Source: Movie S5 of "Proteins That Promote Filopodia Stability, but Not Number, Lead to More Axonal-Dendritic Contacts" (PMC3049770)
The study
The authors express different proteins in cultured rat hippocampal neurons (prepared from embryonic day 18/19) and use time-lapse imaging and immunostaining to ask how dendritic filopodia (thin, headless protrusions) behave and how they relate to contacts with axons and to synapses.

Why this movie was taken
It shows a live neuron at 8 days in vitro transfected with GAP 1–14, the palmitoylation motif of GAP-43, used as a molecular tool to manipulate dendritic filopodia. Companion movies show neurons expressing GFP alone (control) or neuroligin-1. The construct is GFP-tagged according to the paper; the movie is a single greyscale panel labelled "GAP", and brightness is presumably the GFP signal. Wide-field fluorescence, 63× oil objective, one focal plane with focus adjusted by hand, 37°C. One image per minute for 1 h; the printed clock runs from 0 to 59 min. No scale bar is visible in the frames shown.

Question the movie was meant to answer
How do the filopodia-like protrusions of a neuron expressing GAP 1–14 behave over one hour?

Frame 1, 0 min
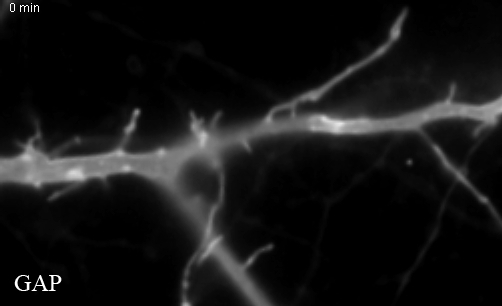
This is a branching dendrite of a young hippocampal neuron, a thick trunk that forks into two daughter branches and carries filopodia along its shafts. In neurons generally, a filopodium is a membrane finger around actin filaments: assembly at the tip competes with rearward flow and disassembly, so it extends, sways and retracts within minutes, sampling its surroundings for axons. At 8 days in vitro, most such contacts are still being made. GAP 1–14 carries cysteines that the cell palmitoylates, anchoring the peptide to the inner face of the plasma membrane; in other work, such motifs increase filopodia number, probably by altering membrane-linked control of actin. The experiment asks how mobile these protrusions are.

At the start, the dendrite already bears many protrusions of varied form: short fingers, a beaded one on the trunk, clusters on the trunk and at the fork, and a long process on the upper branch with a swollen end, perhaps a growing neurite rather than a filopodium. Another long, thin process crosses the lower branch. Bright shaft patches probably mark folded membrane or protrusions seen end-on. Faint thin neurites pass nearby, but axons from untransfected cells would be invisible, so contacts cannot be judged. One frame cannot show which protrusions are moving.

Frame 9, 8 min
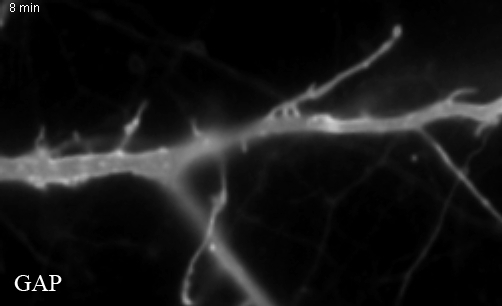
The filopodia are turning over within minutes while the dendrite shafts hold their shape. The side filopodium on the lower branch shrinks to a stub by 3 min and is gone by 6 min. The finger under the trunk also shortens into an irregular edge, and a small one beside it lengthens by 3 min, then disappears within about two minutes. Such retractions probably mean that actin disassembly and rearward flow have overtaken tip assembly.

Others persist but remodel. The beaded trunk filopodium sends a thin tip past its swelling and briefly spreads a small sheet at 4 min, suggesting branched actin there. The fork cluster loses a prong, and a filopodium on the upper branch broadens, then bends over. The long process on that branch shortens and its tip rounds up, so it is not growing outward at present, although short fingers at its base become clearer. The process crossing the lower branch thins near the fork, through retraction or a focus shift.

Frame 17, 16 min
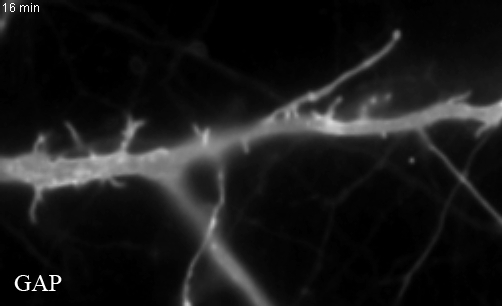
The balance now tips toward outgrowth, with the dendrite sending out new filopodia while its shaft stays put. Under the trunk, the irregular edge where a finger had shortened draws into a point by 11–12 min, then carries a full-length filopodium at 13 min. It persists and kinks by 16 min. Growth that fast probably reflects a burst of actin assembly, perhaps at a site still primed from the earlier protrusion. A smaller filopodium nearby extends, thins, regrows and swings sideways.

The beaded trunk filopodium first shortens as its swelling rounds up, then sends a faint, thin extension sideways at 15 min and has a forked tip a minute later. The swelling may hold actin and membrane that feed new prongs. On the upper branch, filopodia emerge from the bright patch, supporting its reading as folded or end-on protrusions. The long process hardly changes length, so it is much steadier than the filopodia. The process near the fork is distinct again, so its earlier thinning was not a lasting retraction.

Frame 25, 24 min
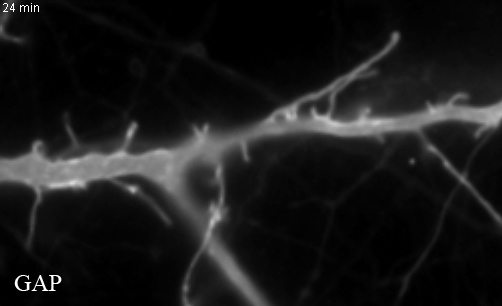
The neuron now produces its longest outgrowth so far, with several filopodia lengthening in bursts between pauses. Under the trunk near the fork, a short filopodium spreads a small sheet at 17 min, and a neighbouring finger appears by 19 min and is gone by 21 min. The remaining stub then shoots out within about two minutes, running beside the lower branch and still lengthening at 24 min, with a bright swelling partway along. Tip assembly has probably outrun rearward flow; the swelling may be membrane and actin left behind or a budding side prong. The kinked filopodium further back stays short until 23 min, then straightens and roughly doubles its length within a minute, about as fast as it first emerged, so the bursts now last longer rather than run faster.

Elsewhere the neuron prunes: the beaded filopodium loses its forked sheet and becomes a single finger. The fork cluster drops to one prong, then sprouts again. On the upper branch, a filopodium reaches the long process and a thin finger now lies alongside it, though one focal plane cannot distinguish contact from overlap. The process crossing the lower branch sprouts side prongs, so it too has active membrane.

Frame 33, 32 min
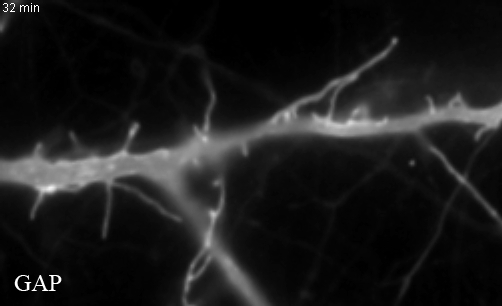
The neuron keeps swapping filopodia, and new outgrowth tends to start where protrusions already stand. Under the trunk, the filopodium beside the lower branch persists and lengthens a little, while a second one emerges at its base between 25 and 27 min. This newcomer peaks at 28 min, shortens, then regrows by 32 min, so retraction need not end a filopodium's life. The older one's swelling fades without giving a lasting prong, which favours a transient accumulation of membrane or actin.

At the fork, two prongs lengthen together by 27 min. One shortens, while the other extends in steps toward a faint neurite, though contact cannot be established here. The kinked filopodium further back retracts between 25 and 27 min and stays short.

On the upper branch, the filopodium that had reached the long process withdraws, then reaches it again by 32 min, suggesting repeated probing without stable attachment. Where the thin process crosses the lower branch, a finger emerges at 26 min, apparently from the edge of the branch's shaft where a short finger also stood at the start. It grows alongside the process and its tip meets it at 29 min. The two enclose a small loop that still holds at 32 min, so this is a candidate contact that lasts, although a single plane cannot exclude a side prong of the process itself or mere overlap.

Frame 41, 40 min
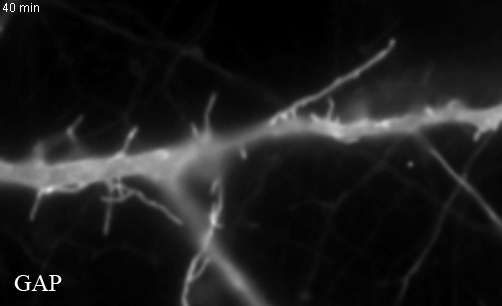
The filopodia now branch: the one beside the lower branch becomes a base for new outgrowth. A small bump on its shaft, seen at 33 and again at 35 min, grows into a side prong that curves back across the neighbouring filopodium by 37 min, then shortens by 40 min. Actin assembly can therefore probably restart along a filopodium's side, although the earlier swelling left no lasting prong. The parent's tip hooks sharply at 38–39 min and loses the hook by 40 min, while the crossed neighbour lengthens until 34 min, then shortens.

Probing elsewhere is only partly held. The fork prong directed at the faint neurite loses roughly a quarter of its length within a minute and does not reach as far again. The upper-branch filopodium draws back from the long process, but only to a finger whose tip stays just short of it, so it neither attaches visibly nor retracts fully. By contrast, the loop at the process crossing the lower branch stays closed throughout, the steadiest candidate contact here, while that process extends and retracts other side prongs. A bright rod over the fork at 35–39 min is perhaps a filopodium lying across the shaft. A trunk filopodium forks and lengthens at 39–40 min.

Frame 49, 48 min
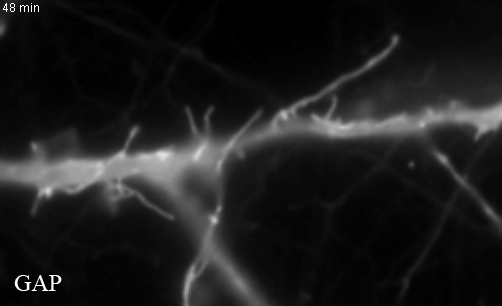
The neuron's most dramatic outgrowth now comes from the process crossing the lower branch. Its thin end, which had drawn back from the fork by 43 min, spans it again at 44–45 min, lies over the upper branch by 46 min and runs past it at 47–48 min. This late surge fits an exploring neurite tip led by actin, perhaps an axon's, though a filopodium from the upper branch meeting it end to end would look similar. Lying over the dendrite does not prove contact. Further back along the same process, the loop at the lower branch stays closed, so one thin process combines a mobile end with a steady crossing.

Beneath the trunk, the side prong regrows across its neighbour within a minute, then shrinks. The crossed filopodium shortens by 43–44 min, regrows with a hooked tip at 45 min, then collapses to a blurred stub, through retraction or by leaving focus. Their parent persists, only slightly shorter, so neighbouring filopodia differ in stability.

At the fork, a stub lengthens into a second prong by 45 min. The bright rod reappears, apparently continuous with the prong bases, supporting a filopodium lying across the shaft. On the upper branch, a finger shoots out under the shaft at 41 min and is drawn back by 43–44 min. The forked trunk filopodium fades into a faint veil.

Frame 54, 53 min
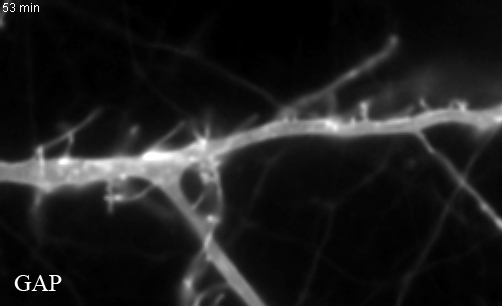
The neuron continues local remodelling through 52 min while some filopodia hold steady. One fork prong lengthens by 50 min, then shortens within a minute. Beneath the trunk, the parent filopodium barely changes, while its blurred neighbour forms a short finger at 51 min that curls a minute later. A bright strand appears across the trunk at 51 min and is still there at 52 min, probably a filopodium folding or growing over the shaft. The process that surged past the fork stops advancing but keeps its reach, so that extension lasts for minutes.

Above the trunk, the veil gives way to two curved filopodia at 50 min; the forked filopodium was therefore perhaps out of focus rather than lost.

At 53 min the focal plane shifts toward the shafts, so the apparent reshuffling cannot be read as growth or loss. Beneath the trunk, the parent filopodium becomes a blurred band beside the lower branch, so it is still there but at another depth, while a different, curved filopodium is now sharp. The shift also reveals short, some knob-tipped protrusions on the upper branch, showing that the dendrite bears protrusions at several depths and that one plane undercounts them.

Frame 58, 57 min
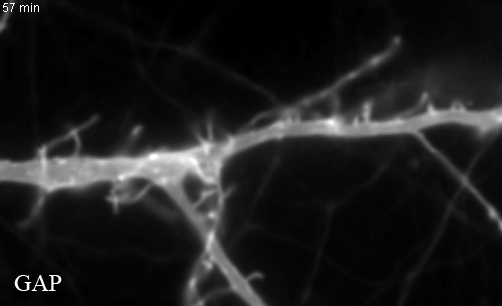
The focal plane now stays nearly constant, so growth and loss can be read again, and the neuron is still exchanging filopodia within minutes. Above the trunk near the fork, a straight filopodium bulges midway at 54 min, shortens and curves by 55 min, and collapses to a bright mound at 56 min. Its membrane and actin are probably drawn back into its base; the mound then flattens along the shaft.

Growth continues elsewhere. The lower branch shows only a slight bump at 56 min, then a hooked filopodium a minute later, so previously quiet shaft can also initiate protrusions. A filopodium beneath the far trunk shortens at 55 min, then regrows with a bent tip. The process crossing the lower branch again changes its side prongs.

By contrast, the curved filopodium that came into focus beneath the trunk at 53 min keeps crossing its neighbour while its middle bows and flattens. The older, straight filopodium beside the lower branch remains as a blurred band in its former place, and the upper branch's long process barely changes length. Persistence therefore need not mean immobility, nor does it prove synaptic contact.

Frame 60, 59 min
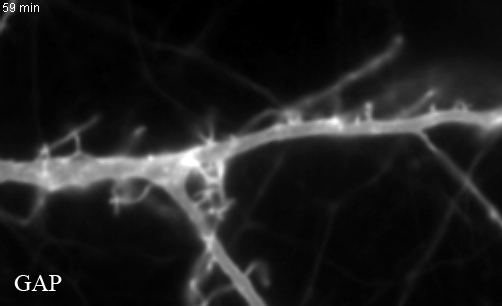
The neuron is still remodelling its filopodia as the hour ends. On the lower branch, the new hooked filopodium straightens at 58 min, then lengthens and arches over by 59 min, so the once-quiet shaft site sustains growth. The process crossing that branch sends out a long side prong at 58 min and loses it a minute later, leaving a tangle of short prongs; tip assembly there was probably quickly overtaken by retraction. Beneath the far trunk, a filopodium's bent tip now continues into a faint, thin line, either fresh extension or overlap with a neighbouring neurite. Membrane signal brightens at the fork, probably from folding or bunched protrusions.

The curved filopodium beneath the trunk and the upper branch's long process persist. Over the hour, stable shafts therefore carried mostly short-lived, repeatedly regrowing protrusions beside a few lasting ones. Whether GAP 1–14 caused this mobility needs the GFP control, and synapse formation cannot be judged without axonal and synaptic markers.

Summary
This hippocampal dendrite keeps a stable shaft while exchanging filopodia within minutes. In neurons generally, actin assembly at the tip competes with rearward flow and disassembly, so small shifts in balance extend or withdraw a filopodium. Membrane-anchored GAP 1–14 may alter that balance.

The lower branch lost its side filopodium by 6 min. A full-length filopodium grew under the trunk at 13 min, and another shot out beside the lower branch by 24 min. That one produced a side prong (33–37 min) and held its course to 52 min; after refocusing it remains as a blurred band, beside a different, curved filopodium seen from 53 to 59 min. Fork and upper-branch filopodia repeatedly reached toward nearby neurites and drew back. In contrast, a finger, apparently from the lower branch, met the thin process crossing it at 29 min and closed a loop that held to 52 min. That process appeared to surge past the fork at 44–48 min. A hooked filopodium grew on the lower branch at 57–59 min. The upper branch's long process shortened early, then changed little. The focal shift at 53 min exposed protrusions at other depths, so comparisons across it are unreliable.

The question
Over one hour, this neuron's filopodia-like protrusions are highly motile: they extend, bend, branch, retract and regrow, many within one to several minutes, while a few persist yet change shape. The movie answers the descriptive question clearly for this dendrite. The best evidence is loss by 6 min, outgrowth at 13 and 22–24 min, side branching at 33–37 min, and collapse and new growth at 54–59 min; the 0, 16 and 40 min frames show the changing set. It answers only partly for lifetimes and numbers, because one focal plane misses protrusions. In the companion GFP and neuroligin-1 movies, most of the few filopodia keep their places for the hour, although one GFP filopodium shortens for good by about 19 min and another bends repeatedly. That contrast fits greater motility with GAP 1–14, but one dendrite per condition, differing in thickness and protrusion number, cannot establish cause. Nor can this movie show whether contacts stabilise or become synapses.

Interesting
1. Filopodia regrow where earlier ones stood: under the trunk, at the crossing on the lower branch (0–5 min, again from 26 min), and perhaps further along that branch, whose late filopodium arises near the one lost by 6 min. Sites may retain actin regulators. Confidence is moderate, since blur could hide survivors; test with z-stacks, an actin reporter and comparison with randomised positions.

2. Filopodia swell, spread small sheets and form side prongs (4, 17, 33–37 min). Branched actin made by Arp2/3, which lies along and at the tips of dendritic filopodia in cultured neurons [PMC9998662], could seed these. I am confident of the remodelling but not the mechanism; test by imaging labelled Arp2/3 during acute inhibition, with GFP controls.

3. The process crossing the lower branch keeps a loop with it for over 20 min, yet its far end surges and sprouts (44–59 min). It may be an axon or neurite exploring its own cell's dendrite, or an end-to-end meeting with another filopodium. Confidence in its identity is low; test with axonal and dendritic markers, tracing to its origin, and volumetric imaging.

